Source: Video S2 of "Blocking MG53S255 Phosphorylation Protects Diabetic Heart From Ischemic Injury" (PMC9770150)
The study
The authors study MG53, a striated-muscle protein known as part of the cell membrane repair machinery and as a regulator of insulin signalling. They compare wild-type MG53 with a mutant in which serine 255 is replaced by alanine (S255A), in cultured cells and in rodents.

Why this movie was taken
It belongs to a membrane-injury test on C2C12 mouse myoblasts. Saponin is used to perforate the cell membrane, and the cells are incubated with one of three purified proteins: human serum albumin (HSA, the control), recombinant human wild-type MG53, or recombinant human MG53-S255A. From the order, this movie is probably the wild-type MG53 condition, but this is not certain. Green is taken to be FM1-43, a fluorescent dye whose entry into cells is followed as a measure of membrane damage and repair. Single panel, about 202 frames, with no labels, clock or scale bar in the frames shown; frame interval and pixel size are not given.

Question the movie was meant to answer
Does FM1-43 signal change in and around the cells during saponin treatment in this condition, how much, and where?

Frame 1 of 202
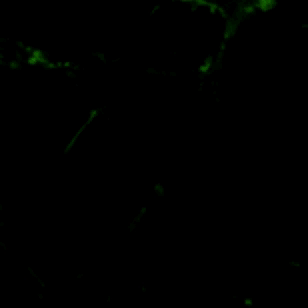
The system is the plasma membrane of C2C12 myoblasts and the machinery that keeps it sealed. FM1-43 fluoresces strongly only once it inserts into lipid, and its charged head keeps it from crossing an intact bilayer. It therefore labels the outer leaflet and slowly enters by endocytosis, but through a breach it reaches the extensive ER and other internal membranes, and the cell brightens. Saponin makes such breaches by complexing membrane cholesterol, and because it acts over the whole surface, it challenges repair more diffusely than a single tear. In other work, MG53 binds phosphatidylserine and, as it oligomerises in the oxidising environment, helps bring vesicles to the wound (PMC10030467); recombinant MG53 from outside co-localises with exposed phosphatidylserine in injured tissue (PMC5008374). The movie tests how well the cells limit dye entry, with a protein that the file itself does not name: wild-type MG53 by the background's inference, but possibly S255A.

At the start, the cells show little sign of dye loading: no cell body is filled, and most of the field is dark. FM1-43 marks only thin processes or edges, a few puncta and some brighter clusters, probably surface membrane, endocytic vesicles or membrane debris. One rounded bright patch could be an already leaky cell. Dark areas may hold intact, unstained cells or none, since the faintest membranes fall below display black, and whether saponin has been added is not shown.

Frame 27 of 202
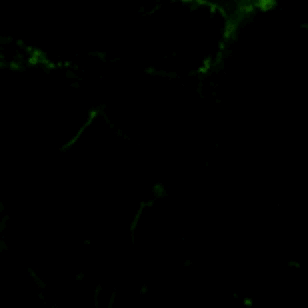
The myoblasts' membranes still hold FM1-43 out: no cell body fills with dye, and the bright clusters and the rounded patch keep nearly the same extent. An unchecked saponin breach would be expected to let the dye spread through internal membranes, so either the detergent has not yet arrived or acted, or damage is still below what this signal can reveal. The frames cannot tell these apart, so this is not yet evidence of repair by MG53.

Faint edges and thin processes, including one branching from the end of the long straight process, were already visible by frame 3 and have not gained since. They come and go only because alternate frames are shown dimmer, which says nothing about the membrane. The one modest change is a redistribution: the branched structure gains roughly a fifth in signal, while the clustered puncta lose about as much, perhaps through bleaching or vesicles leaving focus. The long process bends slightly at its free end, and the fainter one below it changes shape and briefly reaches the rounded patch, probably flexible membrane extensions or retraction fibres moving in the medium or with their cell.

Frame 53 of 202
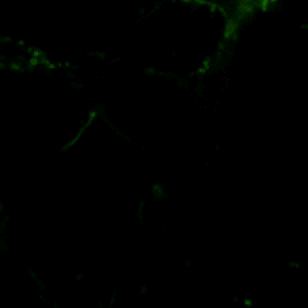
FM1-43 begins to accumulate slowly in one place, the bright branched structure along the upper edge and the arm of membrane below it, while no cell body fills. Between equally exposed-looking frames the branched structure and the arm each gain roughly a third; membrane debris outside the cells gains only about a tenth and the long process about a quarter. The excess is small, so it could be more dye binding surface membrane, or early entry into this part of the cell.

Faint specks now lie in the dark area below the arm, and the signal in its thick part is broader and more diffuse. This could be dye reaching internal membranes or simply a thin, stained cell margin rising above display black. The apparent dimming of faint membranes on alternate frames is an imaging effect, and it reports neither dye loss nor resealing.

The clustered puncta stay separate, with some looking ring-like, as expected of dye held in vesicles or membrane blebs rather than spreading through the ER. The lower process again changes shape while the long one stays put, so it is probably loosely attached.

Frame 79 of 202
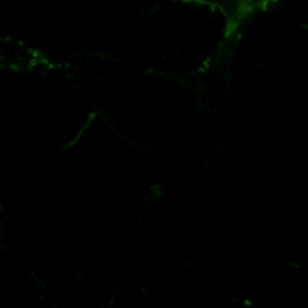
The myoblast takes on a little more FM1-43, and the gain is steady rather than cyclic. The branched structure brightens by roughly a further third, and a faint web spreads below its arm into the neighbouring part of the cell, while the ring-like puncta stay separate, as if their dye remains confined to vesicles or blebs. The field-wide dimming seen in some frames is an imaging effect that affects every other frame; frame 79 itself is slightly dimmer than its neighbours.

Thin margins become traceable for the first time. Faint lines run from the puncta toward the end of the long process and onward along its curved branch, nearly to the rounded patch. They probably outline thinly spread cells whose interiors still exclude dye. Debris and the long process gain less than a fifth, so the extra signal on the cell is probably dye binding to, or entering, cell membrane rather than a general brightness rise.

The lower process lengthens, shortens and finally lies faintly toward the rounded patch, supporting a loosely anchored, flexible membrane strand. Nothing here distinguishes saponin injury from ordinary staining, so MG53-dependent repair cannot be read.

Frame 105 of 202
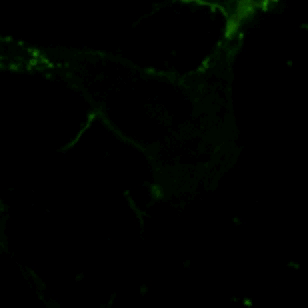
FM1-43 signal now spreads through the body of the large, thinly spread myoblast, not just along its margins, and it does so progressively. It thickens first below the arm of the branched structure, by about frames 81–89, reaches the lower body near the rounded patch by 93–101, and shows as specks in the centre by 105. About half of the body now stands above black, against about a tenth near frame 77. A large oval region stays mostly dark, probably over the nucleus, which has little membrane to bind dye.

The long straight process and the debris outside gain only about a tenth over the same time, so this is dye accumulating in the cell, not a brightness rise. It could be early saponin leakage letting dye reach the ER, but progressive surface staining, endocytosis or thicker regions crossing the display threshold first would look similar. Neither a breach nor MG53 repair is established.

The curved branch and rounded patch, earlier read as a process and a possible leaky cell, now appear to lie on this cell's margin. A new dye-holding spot appears on the lower edge of the narrow end from about frame 95, probably a vesicle or bleb. The lower process reappears as a branched strand outside the cell.

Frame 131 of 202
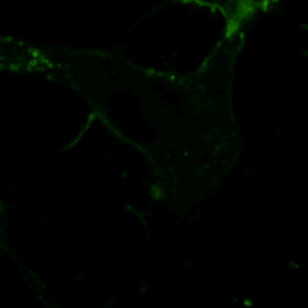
The large myoblast keeps accumulating FM1-43 and nearly doubles the signal in its body, steadily and without any loss. The haze covers about half of the body at the start and four fifths now, reaching the centre and the narrow end, while the cell's margins sharpen. The long process and the debris outside gain only some 13–16%, so most of the rise belongs to the cell. Such a gradual gain fits slow leakage through small saponin pores, endocytosis or continuing surface staining; it does not resemble sudden flooding.

The haze now crosses much of the oval I assigned to the nucleus, leaving a larger dark area beside the curved margin and a smaller one under the upper margin. That weakens the single-nucleus reading, unless a fold of the nucleus, or membrane above or below it, is being stained.

Two puncta grow out of proportion to the haze. One on the upper margin appears by about frame 111 and strengthens throughout, and another appears inside the outline from about 123. These could be endocytic vesicles or small sites of local dye uptake; MG53 is not labelled, so calling them repair patches would be guesswork. Fine hair-like projections also become visible outside the upper margin, probably retraction fibres or filopodia.

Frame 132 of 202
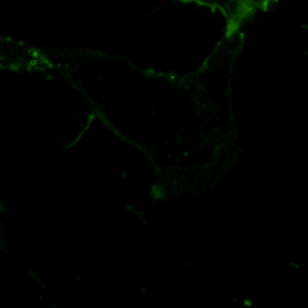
The myoblast shows no real change in membrane integrity over this single frame step. The faint FM1-43 haze that crossed its centre at frame 131 drops out at once, while faint strands outside the cell dim too and the bright branched structure loses only about a tenth. Dye already in internal membranes would not be expected to leave that abruptly. Alternate frames of the movie are shown darker, and this is one of them, so weak signal is pushed to black; compared with frame 130, the body is slightly brighter. The loss is not evidence of resealing by MG53.

What remains shows where the cell holds most of its faint dye: a weak, patchy signal persists along the far side and lower part of the cell, while the centre and the two dark areas fall below black together. The centre therefore carries less dye than the lower body, as expected over a nucleus or thin cytoplasm. The punctum on the upper margin and the one inside the outline both stay in place, so they are probably real dye-holding vesicles or small membrane deposits.

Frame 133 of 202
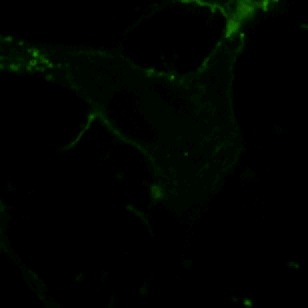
The myoblast has not taken up dye within this single step. The FM1-43 haze returns all at once and evenly, with faint margins of a neighbouring cell and strands outside, because this is a brighter frame of the alternating pair. Compared with frame 131, its true counterpart, the body gains only about 3%. That small gain continues the slow rise of the preceding interval rather than marking a new breach, which should load dye progressively and often from a local site.

The haze's shape is more informative. It ends at the cell's margins and reaches back toward the ring-like puncta, which may therefore belong to this cell. It also again leaves dark areas to either side of the centre, as at frame 131, so the central band is probably real stained membrane lying between, over or within the organelle-poor areas. Whether the dye lies on surface membrane or has leaked inside remains unresolved, so MG53 repair cannot be judged.

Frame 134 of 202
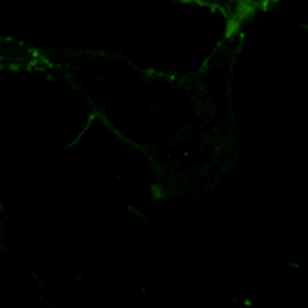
The myoblast shows no detectable loss of membrane dye over this step. The weak FM1-43 signal across its centre drops below black again, and the neighbouring cell's margin and the strands outside fade with it, because this is another darker frame of the alternating pair. Dye bound in internal membranes would not leave separate cells together within one frame, so this is not resealing. Against frame 132, its counterpart, the body has gained slightly, and faint specks now survive in the centre where it was almost empty.

The pattern of what survives is again strongest along the far side and toward the rounded patch, while the upper centre is darkest, so the upper centre probably has the least stained membrane in focus. That fits a nucleus there, or simply thinner cytoplasm. The two puncta stay put, still consistent with dye-holding vesicles or membrane deposits. No cell floods with dye, and neither saponin leakage nor MG53 repair can be inferred.

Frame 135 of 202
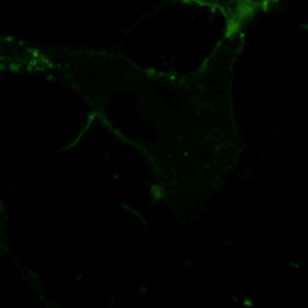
The myoblast's FM1-43 signal is back over most of its thin body, but this is not dye entering in one step; it is the brighter frame of the alternating pair. Read on matching frames, the body gains only about 6% from frame 131 to 135, with no leak-and-reseal cycle at all. The membrane is therefore taking up dye very slowly, by surface binding, endocytosis or minor leakage.

The staining is weak but real, bounded by the cell's margins and continuous toward the ring-like puncta. It spares an elongated area beside the curved margin and a smaller one under the upper margin. The elongated area may be a nucleus or part of one, though thin cytoplasm or a vacuole is possible.

The puncta inside the outline and on the upper margin stay put, while the loose strand outside shifts slightly. Surface staining and slight internal leakage remain indistinguishable, so MG53 repair cannot be judged.

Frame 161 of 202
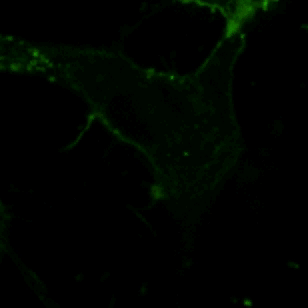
The large myoblast continues to accumulate FM1-43 slowly, gaining about a quarter in its thin body, still without a flood of dye. The rise is steady; the dark-centred frames within the interval are only the dimmer alternate frames. Over the same time the long process does not brighten and the debris outside gains about 5%. The surface of that process seems to have reached its staining limit while the body still rises, which favours dye building up inside, by endocytosis or small saponin pores, although surface staining of the thin body and a slight focus change are not excluded.

The body also becomes more granular, its curved margin brightens by about half, and a faint tail becomes traceable below it. The elongated area beside the curved margin blurs but remains darkest, so it is still a possible nucleus or organelle-poor region.

The punctum inside the outline about doubles by frame 155, then eases, and a fainter neighbour joins it, consistent with dye held in vesicles or a membrane deposit. The loose strand outside keeps changing shape and at frame 161 seems joined to the rounded patch, so it is probably a tethered membrane fibre. Without abrupt loading, damage is limited or undetected here, but MG53's contribution cannot be judged.

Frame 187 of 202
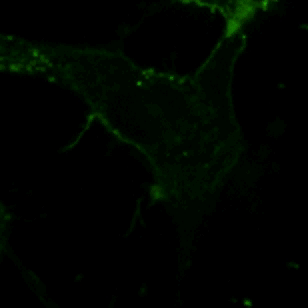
The myoblast gains a discrete spot of FM1-43-stained membrane just inside its upper margin. The spot is absent at frame 171, faint at 173, bright by 177 and brighter still at 187. It rises on the bright and dim alternate frames alike, and far faster than the body haze, so it is not part of the brightness alternation. Neighbouring margin puncta also become more distinct, while the older punctum inside the outline weakens and does not fully recover. The new spot is probably an endocytic vesicle or a small membrane bleb or deposit, either formed here or moved into focus. Uptake at a saponin-damaged site is possible, but the dye does not visibly spread from it, and unlabelled MG53 cannot be placed there.

The body haze does not fade and return; it rises by about a fifth on matching frames, the tail below the cell becomes clearer, and a faint haze outside the far margin strengthens, perhaps a thin neighbouring lamella. Two dark ovals still flank a faint central band, and even the darker one beside the curved margin now carries weak signal. They could be two nuclei, or one nucleus crossed by stained membrane. The loose strand swings and ends forked. The cell still shows no flood of dye.

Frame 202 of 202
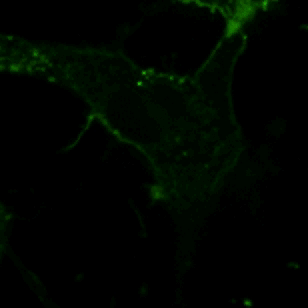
The myoblast reaches the end of the movie without a flood of FM1-43, so its membrane has kept out most of the dye or been leaky only slightly, but it is still gaining. The body rises by just over a tenth in this last interval on matching frames; its apparent loss at frame 192 is only a dim alternate frame, with full signal at 191 and 193. The spot just inside the upper margin brightens further, and a neighbouring group of margin puncta about doubles, without dye visibly spreading from them, as expected of vesicles, blebs or membrane deposits. Two dark ovals again flank a faint central band; they could be two nuclei, one nucleus crossed by stained membrane, or organelle-poor cytoplasm. The loose strand swings and ends as a single thin curve.

Across the whole movie, the body goes from almost unstained to weakly grainy, slowly at first, fastest between about frames 85 and 130, and more slowly after. In the second half the long process hardly changes while the body keeps rising, so focus or general brightness does not explain it. Slow internal uptake by endocytosis or minor saponin leakage is likely, with surface staining adding to it. Limited entry is compatible with MG53 protection, but equally with weak injury; unlabelled MG53 cannot show which.

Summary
An intact plasma membrane keeps FM1-43 on the outer leaflet and in endocytic vesicles; saponin pores, by binding cholesterol, would let it reach the ER and other internal membranes. In other work, MG53 helps bring vesicles to exposed lipid to seal wounds (PMC10030467). Here the myoblasts never flood with dye, but the large cell loads slowly and continuously. At frame 1 only edges, processes and clustered puncta are stained. The branched structure brightens first, from before frame 53, and the cell's margins appear by 77. Signal then spreads through the body, below the arm by 81–89, in the lower body by 93–101 and in the centre by 105, and covers four fifths of it by 131. Every other frame is shown darker, here and in both companion movies, so the flicker at frames 131–135 is an imaging effect, not leakage and resealing. A bright spot forms or comes into focus inside the upper margin between frames 173 and 177 and persists. By frame 202 the body is weakly grainy, with a faint tail. Endocytosis, minor leakage and surface staining all remain possible; MG53 action is not visible.

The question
Largely answered for how much and where. On matching frames, displayed signal over the area of the stained cells rises about fivefold, from frame 3 to 201, half of it by about frame 117. It lies in the branched structure, the large cell's margins, body and puncta; outside the cells only faint strands, debris and patches gain. The long process and debris only about double, mostly before frame 131, so focus or brightness alone cannot explain the body's rise. Clipping of faint signal to black makes exact ratios unreliable.

One companion movie shows what flooding looks like: its cell brightens around the nucleus within about 45 frames, forms blebs and ends far brighter. The other companion gains slowly, as here. The flooding cell is probably the HSA control, and the slow gain here would then fit protection, but each movie shows mainly one cell, conditions are unlabelled and saponin timing is unknown. The companion files are numbered first and second, so this one may be the S255A condition rather than wild type.

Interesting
1. Dye-holding puncta build up along the upper margin, one from about frame 111, a second from 173 and their neighbours by 201. They could be endocytic vesicles, blebs or local repair sites. I am sure they brighten, unsure what they are. Labelled MG53, an annexin reporter and dynamin inhibition would help separate these.

2. The puncta in the cell's narrow end are already separate at the start, and they turn over: a bright one fades by about half, a new one appears on the lower edge from about frame 95, and others brighten late. This could mean vesicle transport, new uptake or a focus shift. Confidence is high for the change, low for its cause. Tracking at short intervals in z-stacks, with LAMP1 or Rab markers and nocodazole, would test it.

3. Two dark ovals flank a faint central band from about frame 113. Their combined length and width resemble the single nuclei of the companion cells, if the scale is the same, so one nucleus crossed by a stained fold or overlying membrane is at least as likely as two nuclei in a binucleate cell. Confidence is low. Hoechst with an ER marker would decide; a cell-impermeant nuclear dye would also test leakage.

